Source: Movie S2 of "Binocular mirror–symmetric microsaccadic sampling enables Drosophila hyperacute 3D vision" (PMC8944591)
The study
The authors combine synchrotron X-ray imaging, electrophysiology, light microscopy, modelling and behaviour in living Drosophila to study photoreceptor movements inside the left and right eyes and their possible role in vision.

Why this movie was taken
It presents the experiment at the DESY P10 beamline on a living, head-fixed fly. The frames seen are labelled wild-type; the study also tested hdcJK910, norpAP24 and trp;trpl mutants, but whether they appear here is unsure. A microelectrode on the right eye and a reference electrode in the thorax record the electroretinogram (ERG, the eye's summed electrical signal) for 250 ms white LED or X-ray flashes; X-ray imaging at 100 fps follows photoreceptor position. The movie is an edited presentation: a drawn beamline setup lies behind inset footage and graphs. The summary panel has LED before X-rays (left), X-rays (middle) and LED after X-rays (right). Upper traces are ERGs (bars 10 mV, 250 ms); lower traces are displacement (bars 1 µm, 100 ms). Middle trace colours probably mark X-ray intensities. No clock is printed.

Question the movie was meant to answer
What, if anything, do X-ray flashes of different intensity do to the eye's electrical signal and to photoreceptor position, and how do ERGs to LED flashes before and after compare?

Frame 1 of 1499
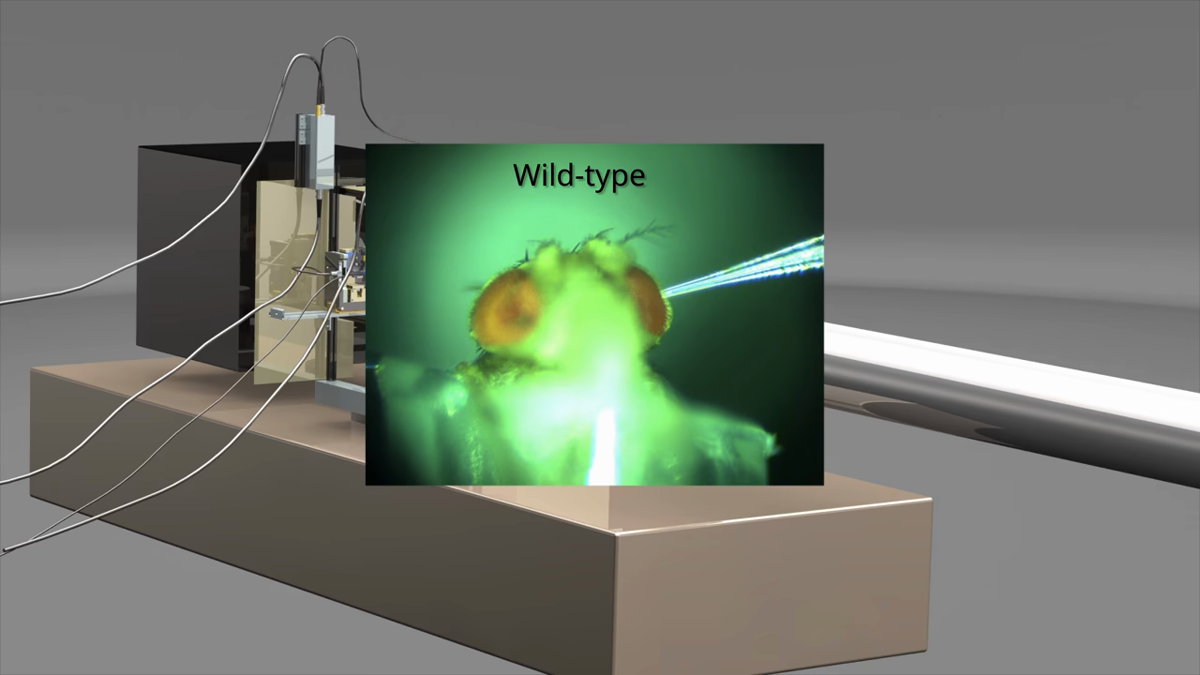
The fly's compound eyes each hold roughly 750 ommatidia, and each ommatidium contains eight photoreceptors whose light-sensing microvilli are stacked into rhabdomeres beneath a lens. From other work, light-activated rhodopsin drives a Gq protein and phospholipase C (encoded by norpA), which cleaves the membrane lipid PIP2. TRP and TRPL channels then open and the cell depolarizes. Photoreceptors signal to lamina neurons with histamine, whose synthesis needs hdc. The ERG sums both stages: a sustained photoreceptor component plus on and off transients from the lamina. PIP2 cleavage is also thought to shrink the microvillar membrane, so phototransduction can move the photoreceptors mechanically.

The experiment asks whether X-rays, used to image those movements, also excite the cells, and whether the eye still responds normally to light afterwards.

For now this wild-type fly is being readied or shown in its recording configuration: both eyes are pigmented and outwardly intact, a tapered glass microelectrode meets the right eye, and the bright shaft over the thorax is probably the reference electrode. The left eye carries no electrode. No ERG or displacement trace is displayed yet, and the photoreceptors are hidden beneath the cornea, so their electrical and mechanical state cannot be read here.

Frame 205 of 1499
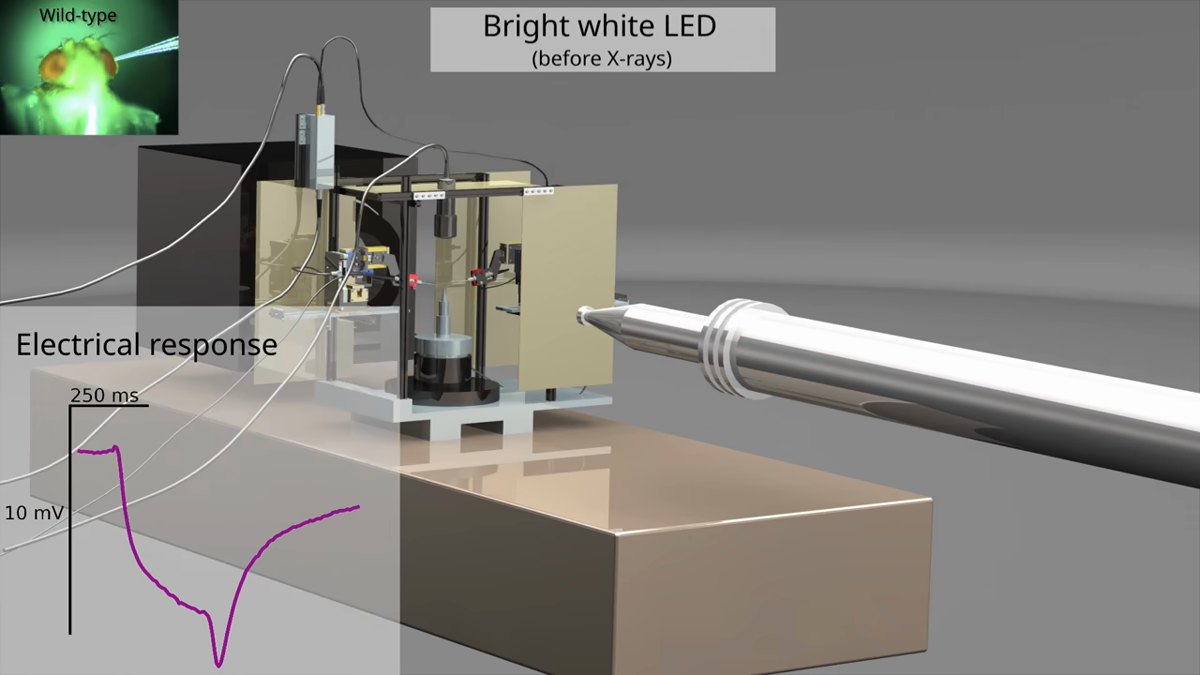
The wild-type eye turns a white LED flash into a normal two-stage visual signal, setting the pre-X-ray reference. At light-on, the ERG makes a barely resolved upward blip, then falls steeply and sags more slowly to about 7 mV below baseline. That sustained fall is probably summed photoreceptor depolarization as TRP and TRPL channels open.

When the flash ends, the ERG first dips a further 2 mV or so. From other work, this off transient arises in lamina neurons, rebounding as photoreceptor histamine release drops, so synaptic transmission appears intact. The small blip is probably the on transient, largely masked here by the photoreceptor response. Recovery then starts fast and slows, as channels close and the cells repolarize, but is still about 2–3 mV short of baseline when the trace ends.

The thinner traces, probably individual recordings, differ in amplitude but share this time course around the thicker, probably mean, trace. Photoreceptor displacement is not yet shown.

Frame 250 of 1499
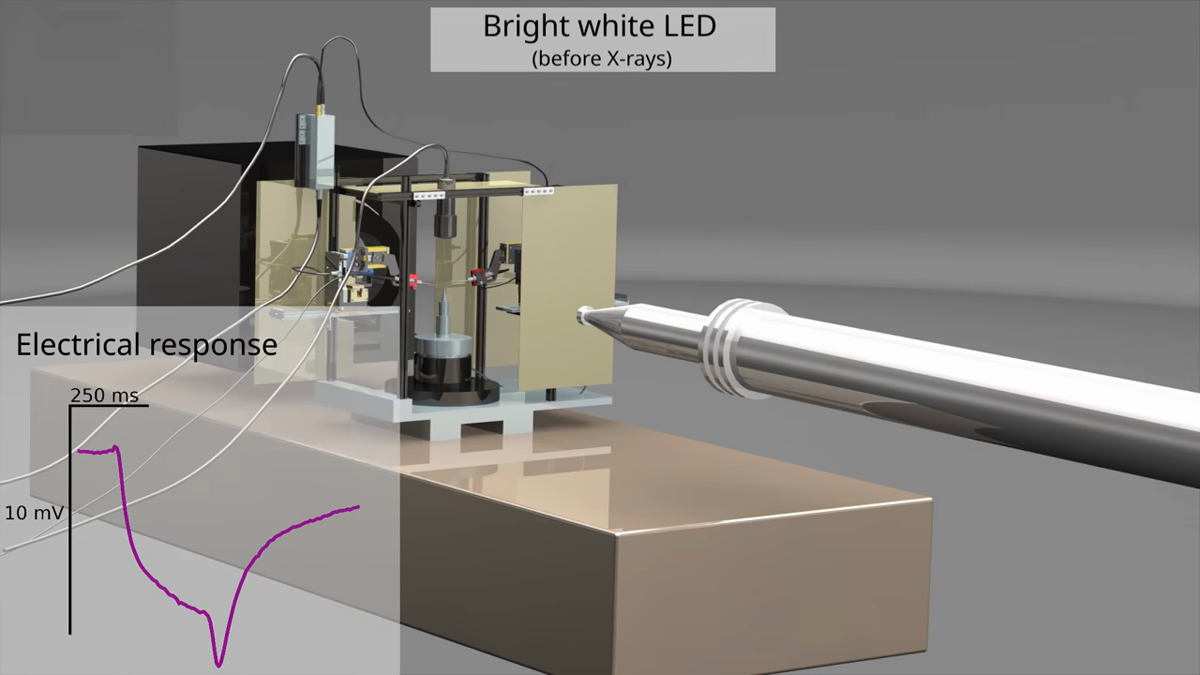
The eye shows no new response here: the completed pre-X-ray ERG stays unchanged while the view of the fly fades out. This tells us nothing about the fly's condition, but the trace remains the benchmark for judging whether X-rays leave visual signalling intact.

Only the average is left on view, because the individual recordings were removed once they had run to their end. While visible they fanned out during the sag but dipped together at flash end, so the eyes or trials differ in photoreceptor response size more than in timing.

The average shows distinct phases in the recovery. The ERG regains about half its peak deflection within roughly 110 ms of the off-transient trough, then creeps upward, remaining about 2.4 mV below baseline some 450 ms after that trough. The fast part probably combines the decay of the lamina transient with photoreceptor repolarization. The slow tail may reflect lingering phototransduction and ion rebalancing, which this summed signal cannot separate.

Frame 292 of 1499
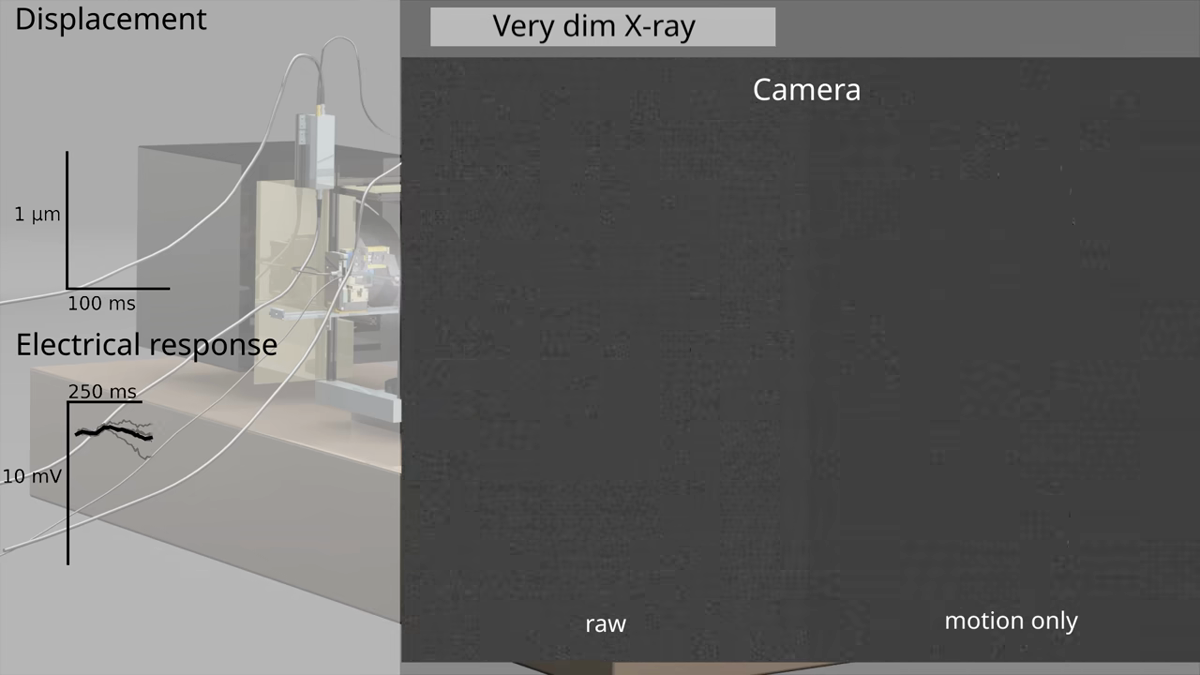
The photoreceptors, now under very dim X-rays, produce at most a weak electrical response so far. The average ERG (thick trace) drifts up about 0.5 mV, then turns and sinks slowly to roughly 0.3 mV below its start after about 260 ms of recording. If the flash begins at the same point as the LED did, the eye is already over 100 ms into it, by which time the LED had driven a fall of several millivolts.

Thin traces, probably individual recordings, start together but fan out after the turn: one stays nearly flat while another falls about 1.5 mV. Some eyes may be near the threshold for X-ray activation of phototransduction, but baseline drift could give the same spread, and an off response is still needed to tell.

Photoreceptor movement remains unknown. The X-ray camera resolves no tissue and the displacement axes are empty, probably because too few X-rays reach the detector, so this is not evidence of stillness.

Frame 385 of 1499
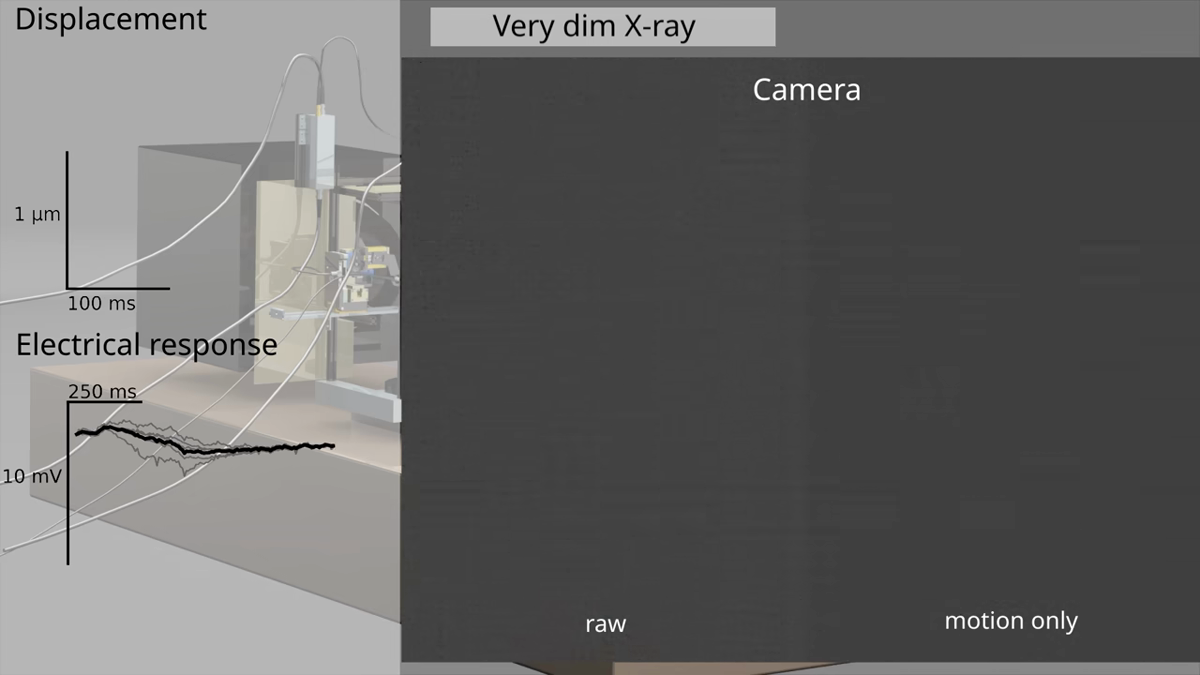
The very dim X-rays probably do excite the eye weakly. The average ERG keeps falling to about 1.2 mV below its start, then stops abruptly about 270 ms after it began to turn down, close to the 250 ms flash length. It recovers only about 0.4 mV over the next half second. This timing favours a stimulus-locked response over the simple drift I considered earlier, although flash onset is not marked.

The strongest individual recording reaches roughly 2.7 mV below its start and rebounds within about 200 ms, as expected if a few activated rhodopsins open TRP and TRPL channels that then close. The weaker ones continue sinking towards the average, so drift probably contributes too. The average shows no clear lamina off transient; the strongest recording's final small dip is only suggestive. Photoreceptor depolarization may be too small or slow to drive a visible lamina transient.

Photoreceptor displacement remains unmeasured.

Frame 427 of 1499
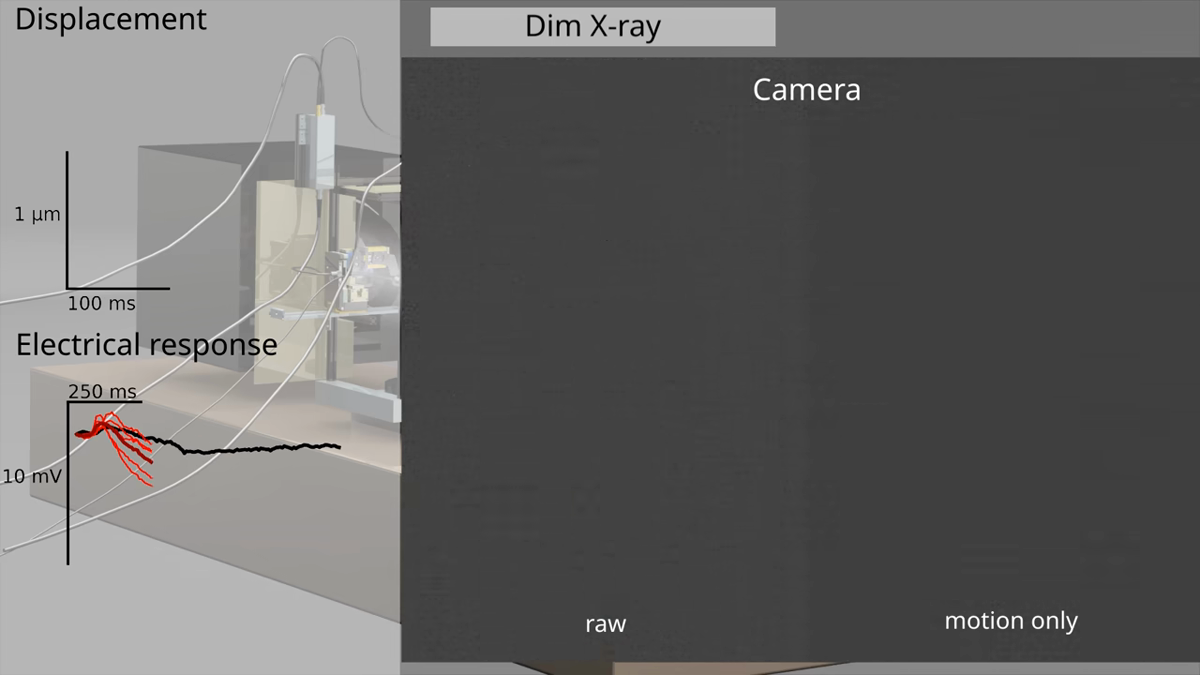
The eye responds more strongly as the X-rays step up from very dim to dim, which supports X-ray excitation of the photoreceptors over drift. About 260 ms into the recording, the average ERG has fallen roughly 1.7 mV below its start, against about 0.3 mV at the same point under very dim X-rays. Individual recordings still vary, from nearly baseline to just over 3 mV down, but most now fall together. Probably more rhodopsins are being activated, so more TRP and TRPL channels open.

Before falling, the traces rise, one abruptly by over 1 mV. This looks like a lamina on transient, suggesting that the photoreceptor signal crosses the histamine synapse. The smaller, similarly timed rise I called drift under very dim X-rays may therefore have been a weak on transient.

The off response is still to come. The X-ray camera briefly shows a faint oblique edge, probably head or eye tissue, but resolves no photoreceptors, so their movement remains unmeasured.

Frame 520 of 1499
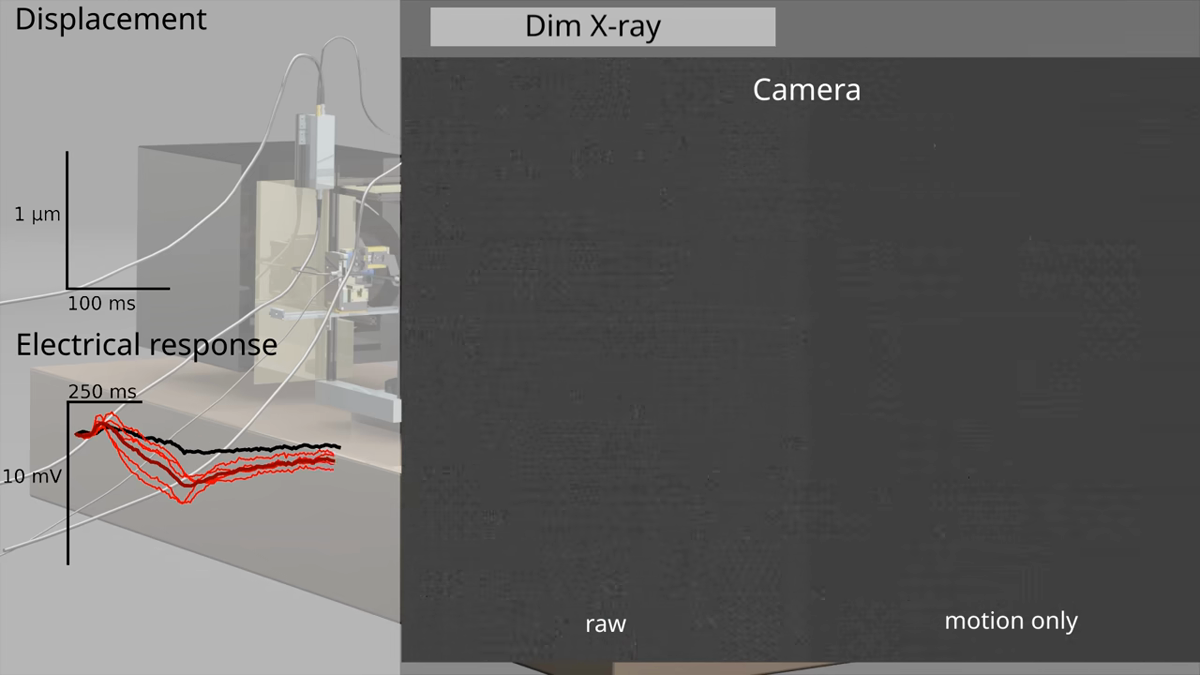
The photoreceptors complete a clear dim X-ray response, switching on and off with the flash. The average ERG keeps falling to about 3 mV below its start, against roughly 1.2 mV under very dim X-rays. All the recordings turn upward at nearly the same moment, about 270 ms after the decline began. Drift would not reverse in step like this, so X-rays are probably feeding into phototransduction, though whether they activate rhodopsin directly or through secondary light or chemistry cannot be told here.

The strongest recordings, about 4 mV down, regain over 1 mV within roughly 100 ms, then all creep upward. The average is still about 1.6 mV below its start half a second later, as after the LED, probably because channel closure and ion rebalancing tail off slowly.

The average has no distinct off dip like the LED's, so lamina signalling at flash end remains uncertain. Photoreceptor displacement is still unmeasured: the detector resolves no tissue.

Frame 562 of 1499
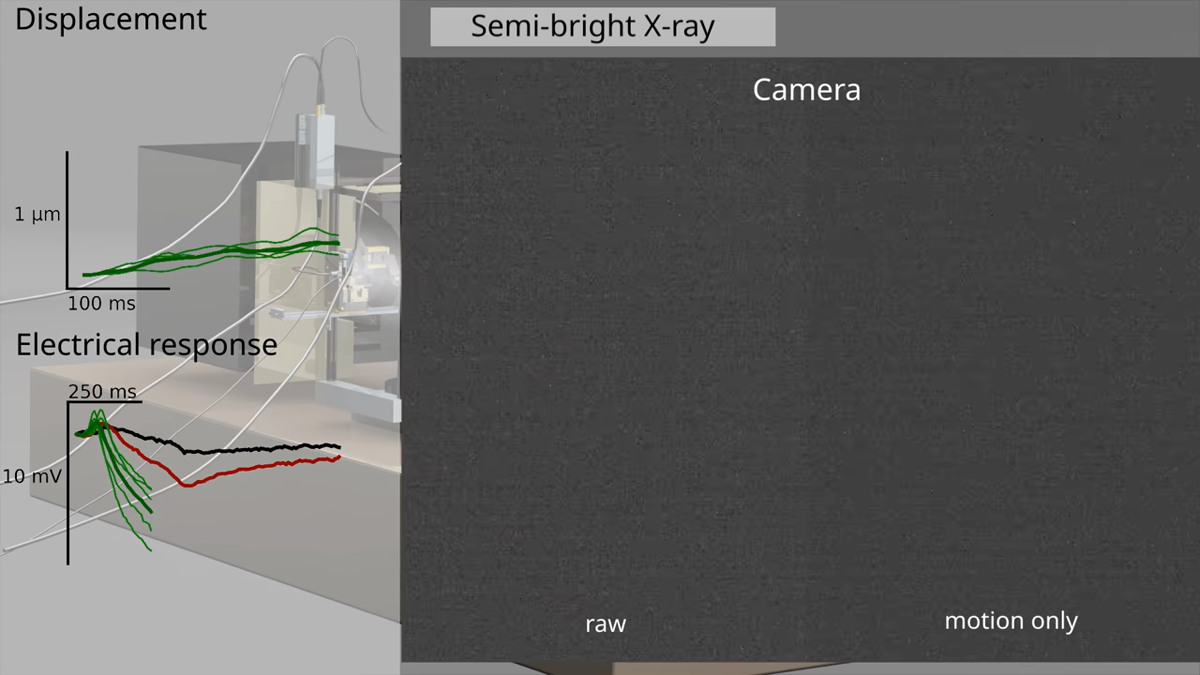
The photoreceptors now respond to semi-bright X-rays both electrically and, it appears, mechanically. In the first displacement measurement, the average rises steadily by about 0.23 µm over 250 ms, roughly half of it in the first 85–100 ms, and all the recordings move the same way. PIP2 cleavage shrinking the microvilli would fit this slow build-up, but eye muscle activity or heating could also move tissue. The tissue edge in the X-ray view holds its place by eye, so the evidence for movement is the plotted trace. Because the X-rays both stimulate and illuminate, movement cannot be followed before or after the flash.

About 260 ms into the recording, the average ERG is around 5 mV below its start, against 1.7 mV for dim X-rays, and still falling. The strongest recording exceeds 7 mV, approaching LED size. A brief rise, up to about 1.4 mV, precedes each fall, strengthening the case for a lamina on transient and histamine transmission. The off response is still to come.

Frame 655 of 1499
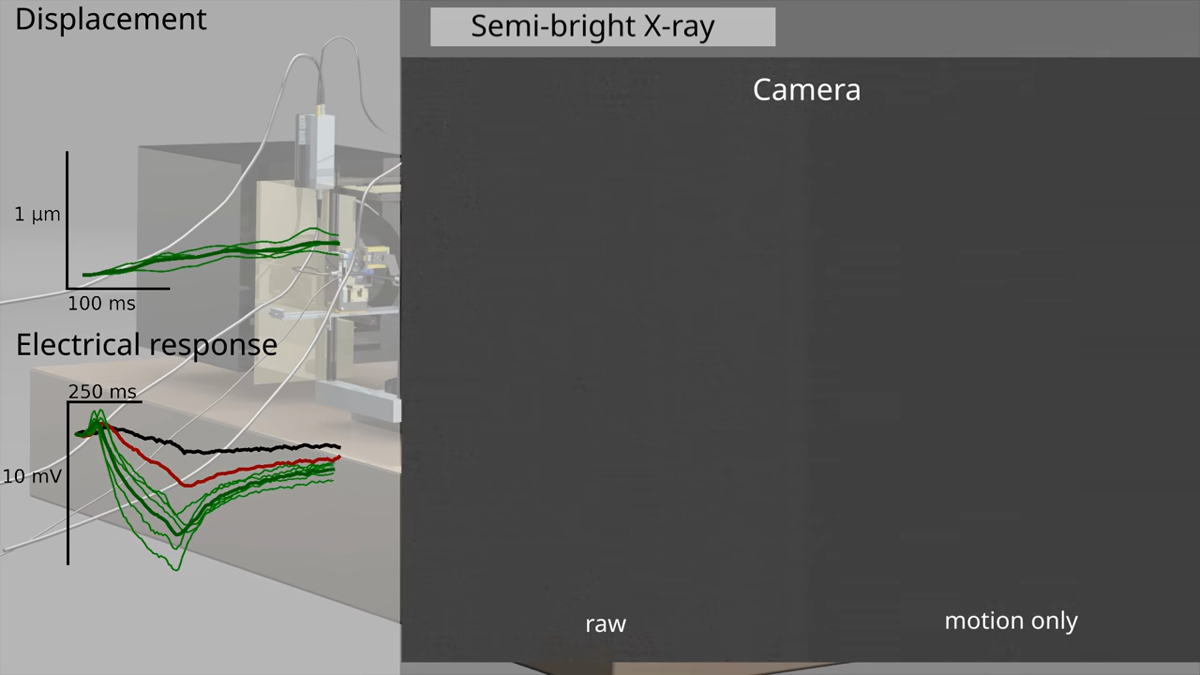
The photoreceptors complete a semi-bright X-ray response close to LED size, then repolarize when the flash ends. The average ERG bottoms out about 6.3 mV below its start, roughly twice the dim response and near the LED's 7 mV sustained fall. The turn comes about 270 ms after the decline began, again matching flash length. About half of the recovery takes 100–150 ms; the rest is slow, leaving the average about 2.2 mV down half a second later, much as after the LED. This probably reflects TRP and TRPL channels closing, then lingering transduction and ion rebalancing.

Individual recordings spread over about 3 mV at the trough but converge to within about 1.2 mV, so they differ mainly in response strength rather than baseline drift. The strongest shows a small final dip, possibly a lamina off transient, but the average has none as distinct as the LED's.

Displacement covers only the flash, so whether the photoreceptors move back is unknown.

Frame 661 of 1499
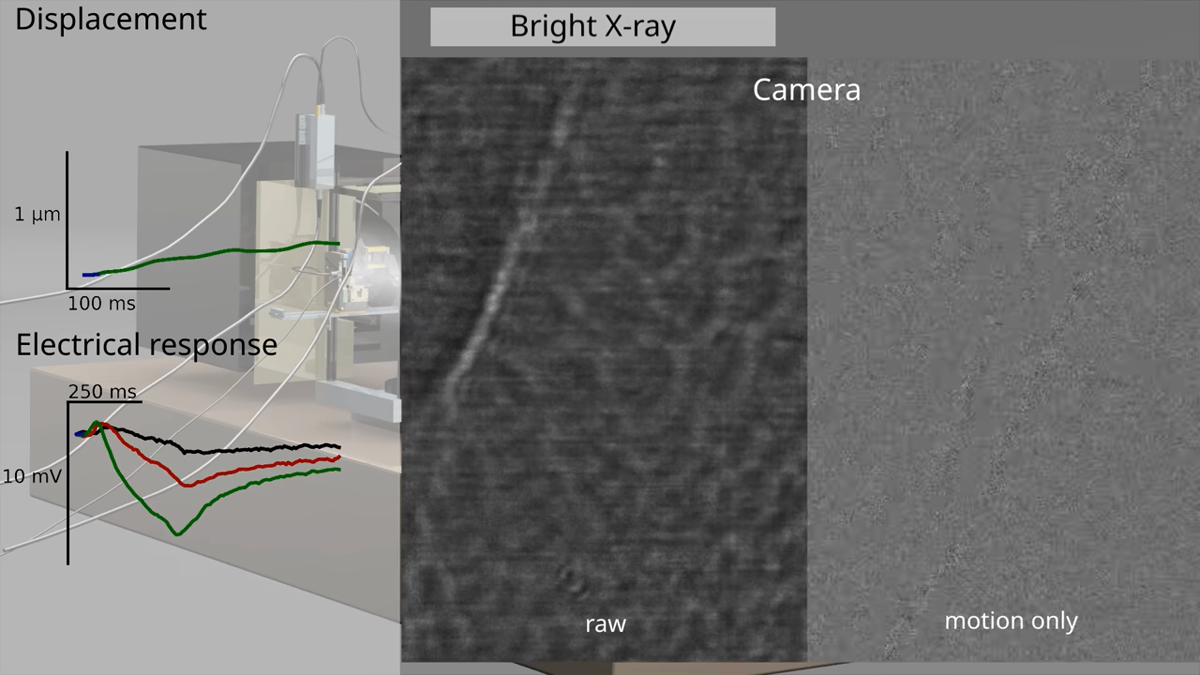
The eye has just entered the bright X-ray flash and has not visibly responded yet. The displacement average covers only about 15 ms, one or two camera exposures, and is flat. The ERG average, about 30 ms long, is still at its starting level, stopping just before the earlier traces began their on rise. This probably captures the baseline and the short latency in which activated rhodopsin must recruit Gq and phospholipase C before TRP and TRPL channels open. The semi-bright average, still shown, had not yet risen by this stage either, so the lack of movement says nothing yet about response strength.

With more X-rays reaching the detector, the tissue now shows a sharp oblique boundary, probably cuticle or an eye margin, beside mottled, curved texture that may come from ommatidia, though individual photoreceptors cannot be identified. The boundary holds its place, and the motion-only view shows only faint, flickering differences, so no tissue movement is established.

